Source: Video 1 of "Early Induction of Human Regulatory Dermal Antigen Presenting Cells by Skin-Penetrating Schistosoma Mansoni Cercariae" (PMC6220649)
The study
The authors place S. mansoni cercariae, either untreated or radiation-attenuated (20 krad), on pieces of human abdominal skin left over from surgery, film them, and then test how antigen-presenting cells of the skin respond.

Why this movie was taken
It is part of the description of how the larvae behave on human skin. Live cercariae labelled with the fluorescent dye Cy5-methyl-methyl (red) were added to the epidermal side of a small explant (4 × 8 mm) in a confocal dish and filmed by time-lapse confocal microscopy with a 10x objective. Blue is skin autofluorescence under 405 nm light and shows the dermis; the epidermis lies between the dermis and the outer skin surface. Single panel. The movie has no caption; these are probably untreated cercariae, but this is not certain. The paper describes observation over 30 min; the frame interval is not given, and the frames shown have no clock or scale bar.

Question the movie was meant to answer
What do the cercariae, including their heads and tails, do at the human skin over time, and where do they go?

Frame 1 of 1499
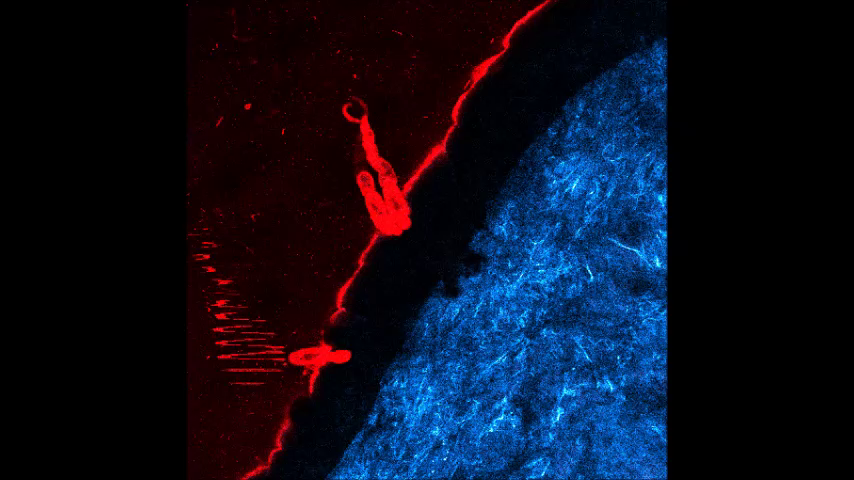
Schistosoma cercariae are non-feeding larvae that live on stored glycogen and must find a host quickly. Each has a head, which becomes the schistosomulum, and a forked, muscular tail that drives swimming. From other work, skin lipids trigger attachment and penetration: suckers grip, acetabular glands release proteases such as cercarial elastase, and body contractions push the head through the stratum corneum while the tail is shed. Here, larvae meet explanted human epidermis, the unlabelled band between the outer surface and the autofluorescent, fibrous dermis. With no blood flow, the movie tests entry, tail fate and depth, not onward migration.

Invasion has already begun. One larva lies across the surface, its front end inside the outer epidermis and its rear still outside. The comb of streaks behind it is probably its tail beating faster than the laser scans, so that thrust may still be assisting entry. At a second site, at least two larval bodies converge with their front ends pressed into the surface; one trails a tail with a curled tip, while the other shows no clear tail, whether shed or out of focus. Shared entry may exploit a weak spot, but this is a guess. Cy5 also marks the skin surface, probably as free dye or larval material bound to the stratum corneum. No labelled larva has reached the dermis.

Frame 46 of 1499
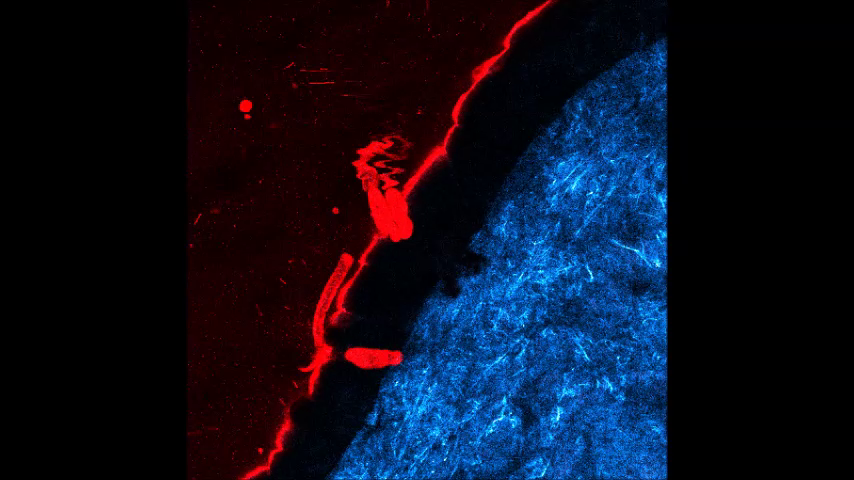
The first larva has got through the outer barrier and left its tail behind. While its tail alternated between beating and bending, its body stayed pinched at the surface, as if squeezing through a narrow opening. Most of the body then bulged within the epidermis with a thin rear still in the opening, and soon separated from the tail. The head now spans the deeper epidermis with its narrow tip at the edge of the dermis. The tip gained depth in fairly even steps, averaging about a seventh of a body length per scan, with no lasting jump in pace once the body swelled inside. The opening clearly constricts the body, but body contractions, probably helped by gland proteases, seem to set the pace, and the last stretch is covered without tail thrust.

The shed tail lies outside along the skin and has changed position since separation, so its muscle may still be active, though drift is possible.

At the shared site, both larvae keep their tails, correcting my earlier doubt about one. The tails still beat intermittently, but the bodies remain largely outside, so entry is not synchronous.

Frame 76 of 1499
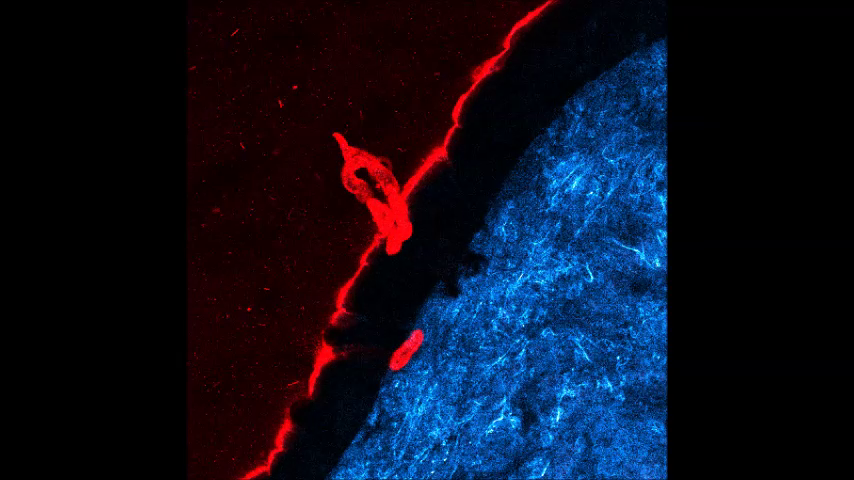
The first schistosomulum has reached the outer edge of the dermis, stopped heading straight inward and turned along the boundary. Its front end bent first on crossing the dermal margin, then the rear swung round behind it. The shortened body now lies along the border, its front part overlapping the outermost dermis and its rear straddling the edge. Bending front first suggests active, muscular steering. The basement membrane and dense collagen probably resist it more than the epidermal cells did, so it may be probing for a way through. A faint Cy5 trail links it to its entry point, probably shed surface material or dye left in the tunnel.

A detached, forked tail appears at different places and orientations in the medium, then leaves view. It is probably the shed one, still swimming without its head, though flow could also carry it.

At the shared site, one larva has pushed a narrow front end further into the epidermis. Both tails remain attached and switch between zigzag beating and slow bending, so thrust may contribute alongside the body's own contractions and secretions.

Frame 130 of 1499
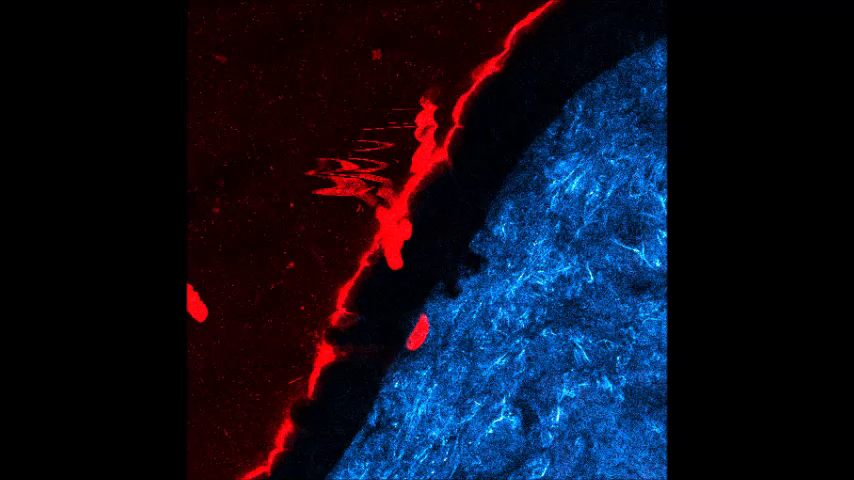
The first schistosomulum is creeping along the border and, at the same time, slipping into the outermost dermis. It has moved less than half a body length, with its narrower front leading and its rear drawn up, a shape that fits a cycle of extension and contraction. Most of its visible outline now lies on the dermal side of the border, where it appears as a gap in the dermal autofluorescence. It has therefore probably breached the basement membrane zone here, although overlap through the thickness of the optical section could exaggerate this. Its outline has also shrunk by about a quarter, from contraction or because part of it is leaving the plane. Its earlier crossing of the epidermis was much quicker.

At the shared site, one larva's blunt front end has edged deeper into the epidermis, while its neighbour remains near the surface. Their tails alternate between slow bends and fast beating that the scan breaks into zigzags, so thrust may still contribute alongside body contractions and secretions.

Late in the interval, what is probably another cercaria arrives and touches the surface beside them, its wavy outline suggesting movement during the scan. Settling so close could reflect local skin cues or chance. Another larval body has entered view in the medium, away from the skin.

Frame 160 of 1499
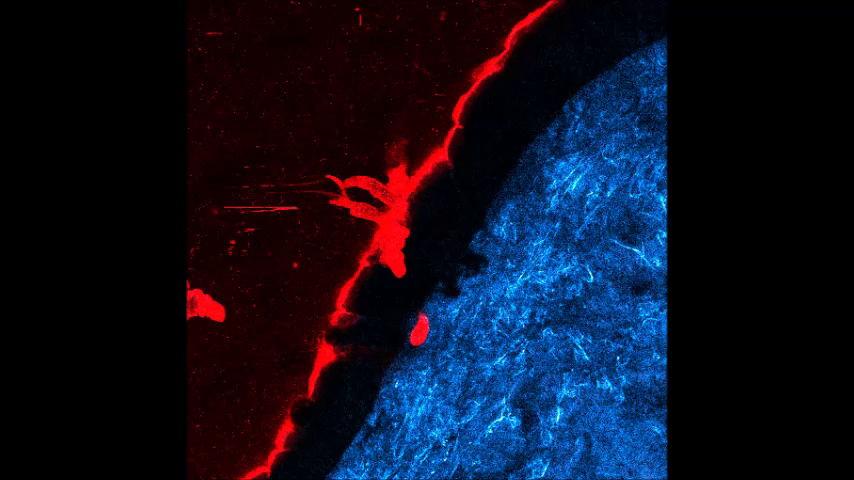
The larvae at the shared site are still working their way in, with small gains for a lot of movement. The leading larva's buried front end has changed from blunt to narrow and sits slightly deeper in the epidermis, advancing at about a quarter of the first larva's pace. This fits a probe-and-grip cycle, in which circular muscle thins and extends the front before longitudinal muscle draws the body after it, probably through tissue loosened by gland proteases. Both tails remain attached and alternate between fast beating and slower bending that reveals their forked tips, so tail activity alone does not bring rapid entry.

The newcomer stays attached, supporting true settlement rather than a passing contact. Its outer part alternates between a wavy, beating outline and a short stump, then fades; it may be tilting out of the focal plane, so this is not evidence of entry or tail loss.

The first schistosomulum has barely advanced, becoming slightly shorter with a rounder rear, and now lies mostly within the outermost dermis. The shape change could be contraction or part of the body sinking out of the plane. The larva in the medium has shifted further into view without reaching the skin.

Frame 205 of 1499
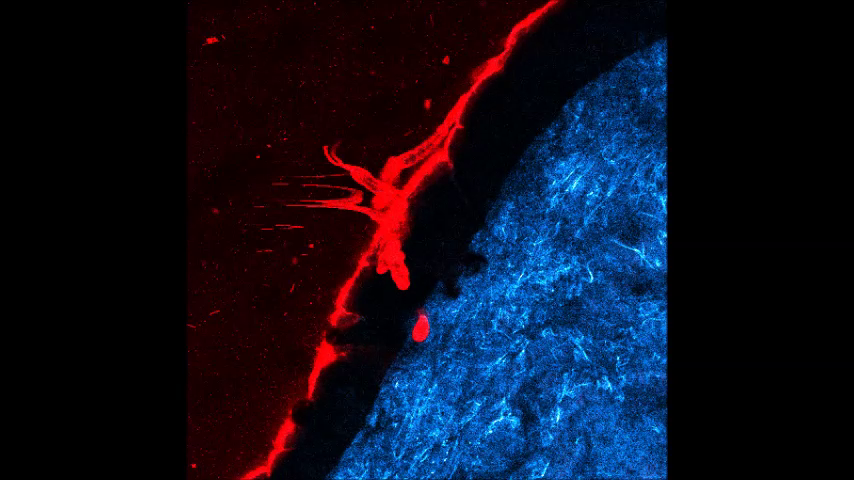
The larvae at the shared site are gaining depth, and more than one may now be using the same breach. The leading larva has pushed its front end a little further toward the dermis, and a second, smaller lobe has emerged beside it within the epidermis. This is probably a neighbour's front end following through tissue already loosened by proteases, although a side bulge of the leader's contracting body is possible.

The newcomer has kept its tail: its outer part shortens to a rounded stump, then reappears as a full forked tail, finally lying along the skin. This supports my earlier reading that it was tilting out of the focal plane. Three tails now share the site, still switching between beating and slow bending. A beating tail lodged in the breach need not still be joined to its body, so whether the deepest larva has shed its own cannot be judged.

The first schistosomulum remains just inside the dermis as a compact teardrop with almost no net progress. Its visible outline keeps shrinking, so dermal collagen may be resisting it, or it may be contracting or sinking out of the plane. The larva in the medium left view without attaching.

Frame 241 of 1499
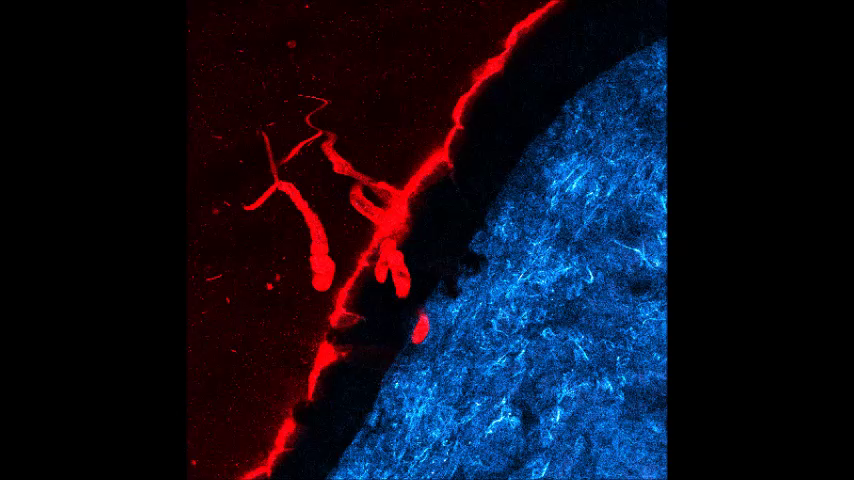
Two larvae are now squeezing their bodies through what looks like a shared breach. The second lobe has lengthened into a distinct body beside the leader, their rears meeting just beneath the surface, so it is probably a neighbour rather than a bulge of the leader. As they separate from the labelled surface, the link to the outside has thinned to almost nothing. The rears may have cleared the stratum corneum, although the link could lie out of focus. The leader's front has gained little depth, so most of the change is the rear following through. Two tails remain outside, still beating and bending, but whether they are still joined to these bodies is unclear.

The newcomer's tail lies along the skin, beats rapidly, then disappears. Soon afterward a forked-tailed larva, apparently with its body attached, appears in the medium near the skin. It may be the newcomer abandoning its attempt, or a fresh arrival.

The first schistosomulum stays in the outermost dermis, changing shape slightly without net progress.

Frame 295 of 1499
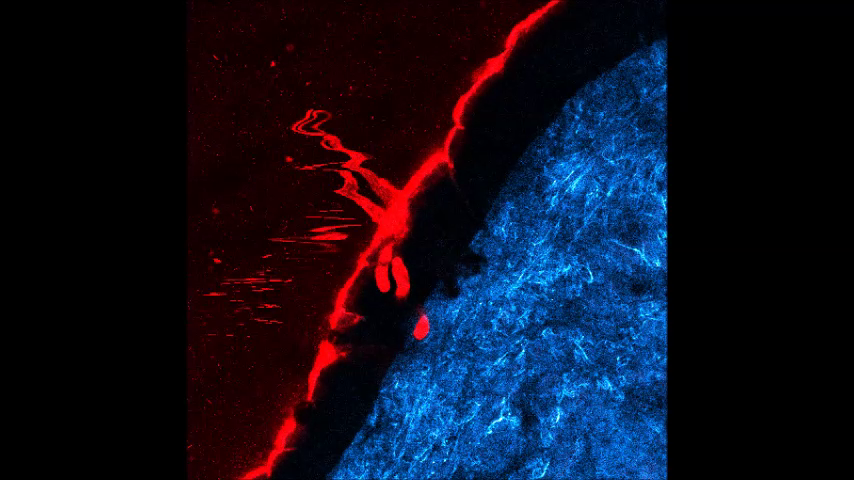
A free-swimming cercaria is now testing the skin beside the shared breach, but it has not committed to entry. Its body swings toward the skin, presses its front end against the surface and folds there while the tail trails behind. It then breaks into beating streaks that seem to lie just off the surface, so the contact was probably exploratory or the grip failed. Skin lipids may have drawn it in, but chance contact is possible.

Inside the epidermis, the paired larvae have drawn apart into two nearly parallel bodies. The follower's front has moved slightly deeper, while the leader has gained no depth. The leader's rear is now rounded and separate, whereas the follower still appears linked to the surface through a narrow neck, so the leader may be fully inside. Two tails still beat from anchored bases outside. They are probably shed but stuck: in the study's other movie, two tails stay lodged in the skin and go on beating after their bodies have moved deeper. They could also belong to larvae outside the focal plane.

The first schistosomulum remains in the outermost dermis without net progress.

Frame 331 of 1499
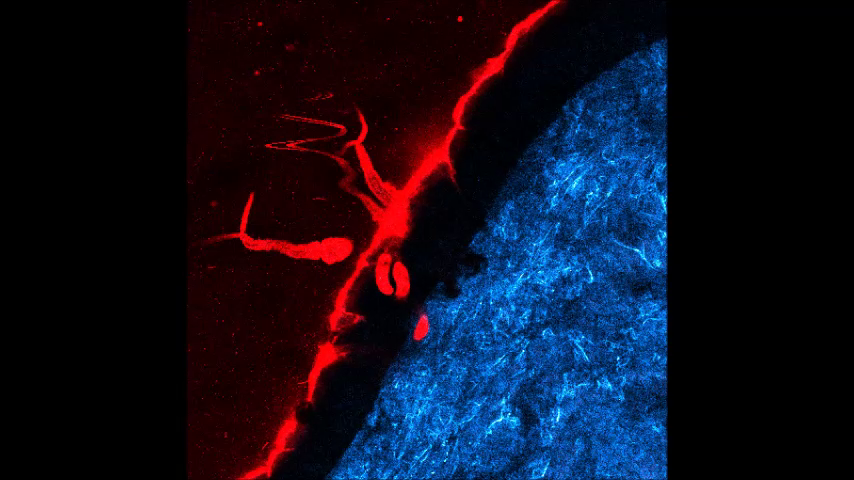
The follower has probably now cleared the outer barrier. The narrow neck that tied it to the surface is gone, and its rear is rounded like the leader's, although the link could have left the focal plane. Both bodies bend slightly but gain almost no depth, so crossing the stratum corneum has not brought the quick run to the dermis seen in the first larva.

Two tails outside still alternate between fast beating and slow, fork-tipped bending from fixed bases. They most likely belong to these two bodies and are shed but still active; they may instead drive other larvae hidden in the labelled mass at the surface. Late in the interval a diffuse Cy5 haze brightens just outside the skin beside them, perhaps dye or larval material released at the surface, though an out-of-focus larva is possible.

The free cercaria stays close without anchoring. Between bouts of tail beating it rests and reorients, ending with its head toward the skin but just short of it. Staying so near fits repeated host testing, perhaps guided by skin chemicals, though confinement in the dish could contribute.

The first schistosomulum remains in the outermost dermis without net progress.

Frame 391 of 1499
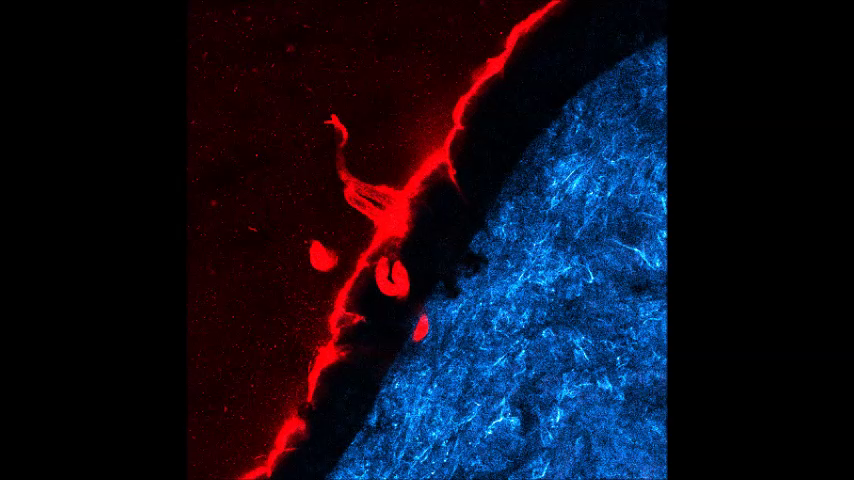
The free cercaria still cannot turn close contact into entry. It swings its head to the skin and bends its front end into a hook almost touching the surface, then straightens as streaks appear beyond its head, probably from rapid movement. By the end only a compact body remains visible, just off the skin. Its tail could have been shed, but no separation is seen, and tilting out of the focal plane is just as plausible.

Inside the epidermis, the follower's deep end has bent across to meet the leader's, so the pair now form a U. Until then they were two separate outlines, each nearly as long as a larval body in skin, so this is most likely two larvae touching rather than one folded back on itself. They gain no depth, and the leader has stopped about a body width short of the dermis.

The two anchored tails keep looping, bending and occasionally beating from fixed bases, showing sustained muscle activity without visible progress inward. The Cy5 haze outside the skin beside them persists. The first schistosomulum stays in the outermost dermis without moving deeper.

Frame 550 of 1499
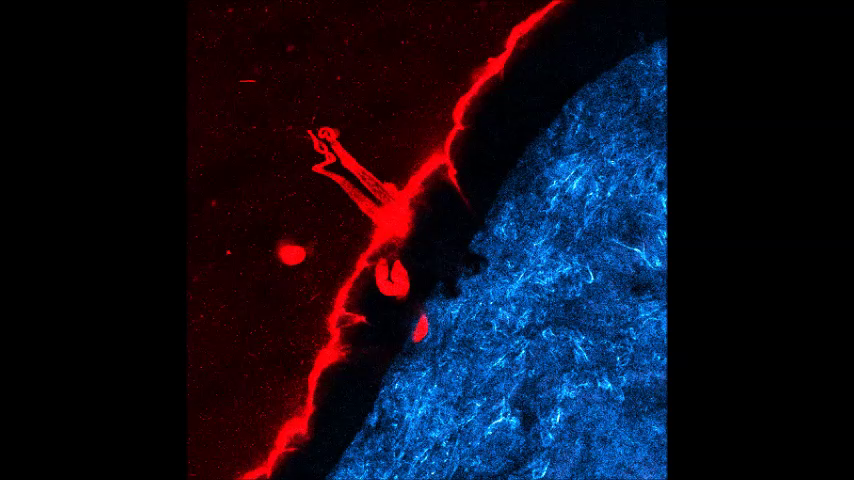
Inward progress has stopped for every labelled larva in the skin. In the epidermis, the paired larvae stay pressed together at their deep ends, gaining no depth and barely changing shape, and the first schistosomulum keeps its place in the outermost dermis. A halt here need not be failure: in other work, larvae quickly reach the base of the epidermis and transform there before crossing the dermis (PMC9062357). Rest, resistance or lost viability would look alike. What does deepen is a thin Cy5 streak from the surface away from the bodies, which now reaches past the middle of the epidermis; it may be dye or shed material spreading along a cleft.

The two anchored tails now mostly coil and bend toward their forked ends, while the parts nearer the skin stay fairly straight. They may be tiring as glycogen runs down, but earlier lulls proved temporary.

The free cercaria has not shed its tail as I had wondered: the tail reappears attached to its bent body. The body then hooks close to the skin without anchoring and backs off, ending as a compact shape in the medium, with its tail probably out of the focal plane.

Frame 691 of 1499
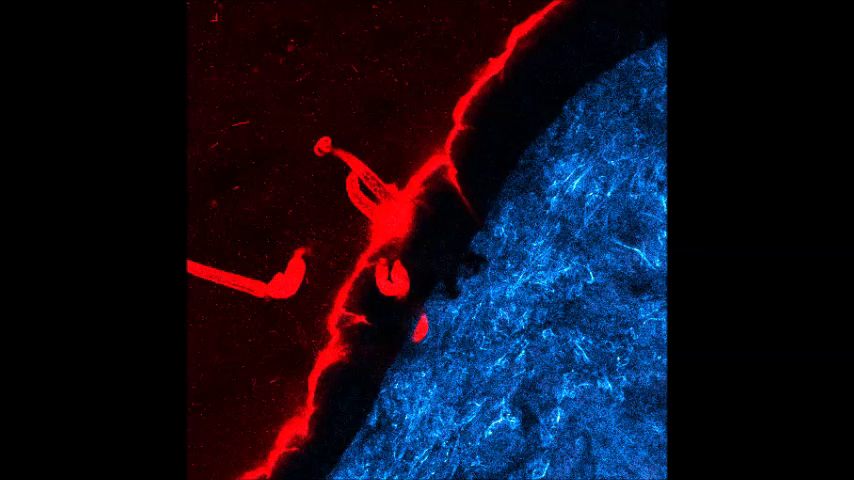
The invasion remains halted, and the free cercaria now spends most of its time resting beside the skin rather than attacking it. After one burst of rapid movement its body settles into a bent posture, its narrowed front end turned toward the skin but not touching it; later the tail alone undulates briefly. Detached-looking pieces of tail come and go beyond its rear until the whole stem appears joined to the body, confirming that it has not transformed. Pausing between swimming bouts is normal in cercariae and saves glycogen, but here it could also reflect fatigue or confinement.

The two anchored tails keep coiling, and one ends arched along its stem. Bending is thus no longer limited to the ends, which weakens my suggestion of tiring, although no clear fast beating is seen.

The paired larvae in the epidermis and the first schistosomulum hold their positions and shapes. Their stillness could mean rest, obstruction or lost viability; this interval cannot tell which.

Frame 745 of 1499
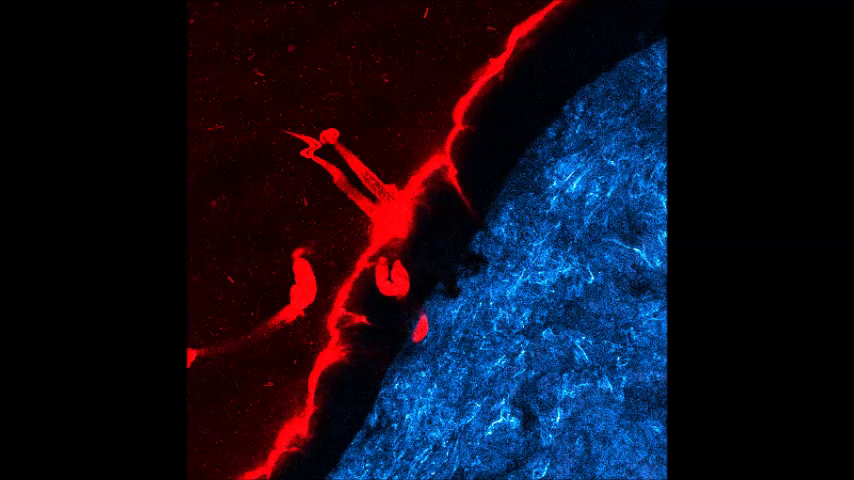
The free cercaria is still resting beside the skin and shifting posture rather than attacking. Its tail swings steadily around the junction with the body, while the bent body stays almost fixed until late in the interval. The body then turns to lie more nearly along the surface and moves slightly closer, but its narrowed front end still does not touch. The gradual swing could be slow muscle activity or passive drift. The middle of the tail fades as it leaves the focal plane, so this is not shedding.

The two anchored tails now differ in activity. One holds a curled tip on a fairly straight stem, with only small shifts. The other repeatedly switches between an arch toward its neighbour and an extended, zigzag shape, which may be sharp bending or fast beating broken up by the scan. General tiring therefore looks unlikely, at least for this tail, yet its effort brings no visible entry.

The paired larvae in the epidermis and the first schistosomulum remain still, so their viability is unresolved.

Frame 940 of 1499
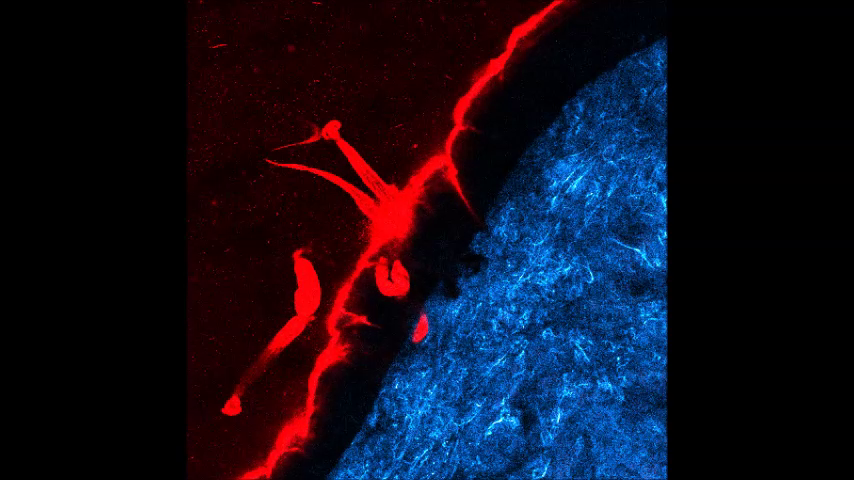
The larvae are still spending muscle effort outside the skin without gaining depth within it. Of the two anchored tails, one stays nearly straight and holds its tip curled. The other goes from a sharp kink to a short, hooked stump, then a zigzag against its neighbour, and finally a long, smooth arc. The stump probably combines bending with movement out of the focal plane. Cercarial tails have their own muscle and glycogen and are known to keep moving after shedding, as two do in the study's other movie, so this vigour does not show that a living body is still attached.

The free cercaria's tail swings toward the skin, lingers there, then swings back outward, while its body barely shifts and its narrowed front end stays just off the surface. The reversal makes one-way drift less likely and fits slow muscle activity, though moving medium could also do this.

The paired larvae in the epidermis and the first schistosomulum keep their shape and position, so obstruction, rest and lost viability all remain possible.

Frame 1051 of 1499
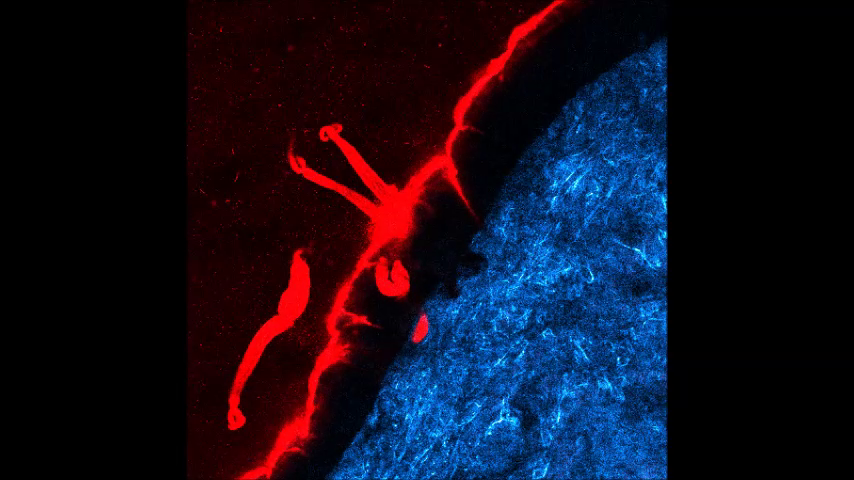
The free cercaria is shifting posture around a nearly fixed front end, still without entering the skin. Its tail first swings away from the skin and then back, while the body hardly moves. Late in the interval the rear half of the body moves away from the skin and the larva straightens into a shallow S, with the whole tail in view and still attached. Because the narrowed tip stays in place as the rear swings, its oral sucker may be holding something, perhaps the dish floor, so its resting spot may not reflect attraction to the skin.

Of the anchored tails, one keeps its straight stem and curled tip. The other repeatedly folds short beside its neighbour and re-extends from the same base, ending long with a curled tip. Such reversals imply working muscle, but the effort still moves nothing inward.

The paired larvae in the epidermis and the first schistosomulum show no visible advance, so the halt persists and their viability remains unresolved.

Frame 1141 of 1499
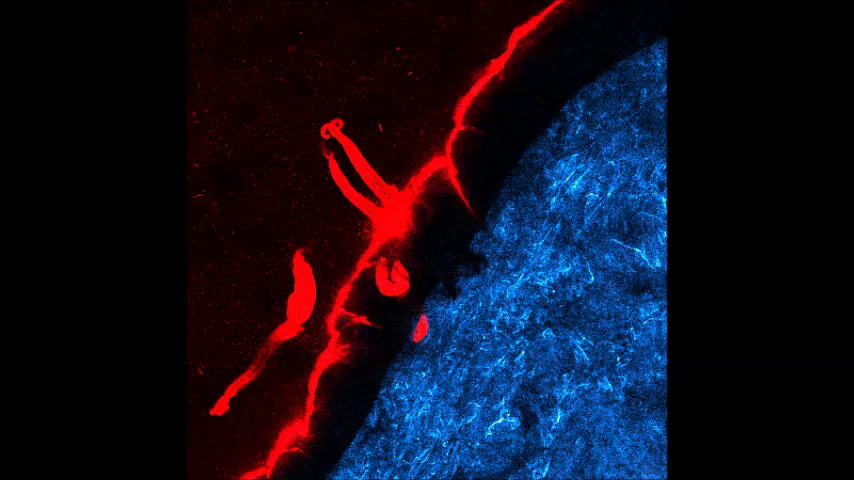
The free cercaria is still flexing its tail without advancing, its front end apparently held in place. Its body bows slightly toward the skin while the narrowed tip barely moves, which supports my guess that the oral sucker grips something other than the skin, although a larva simply resting there would look similar. The tail straightens and its end swings a little outward. Its stem then repeatedly fades and returns while the forked end stays visible, so the middle is probably arching out of the focal plane and back. Such repeated reversals favour working tail muscle over drift, and each return of the whole stem shows the tail has not been shed.

Of the anchored tails, one stays straight and curled at its tip, while the other folds short and re-extends more than once, ending as an arc beside its neighbour. Muscle is thus outlasting invasion: the paired larvae and the first schistosomulum gain no depth. A dark cleft has become clearer across the leader of the pair, perhaps a slight change of posture or loss of label, so it does not settle viability.

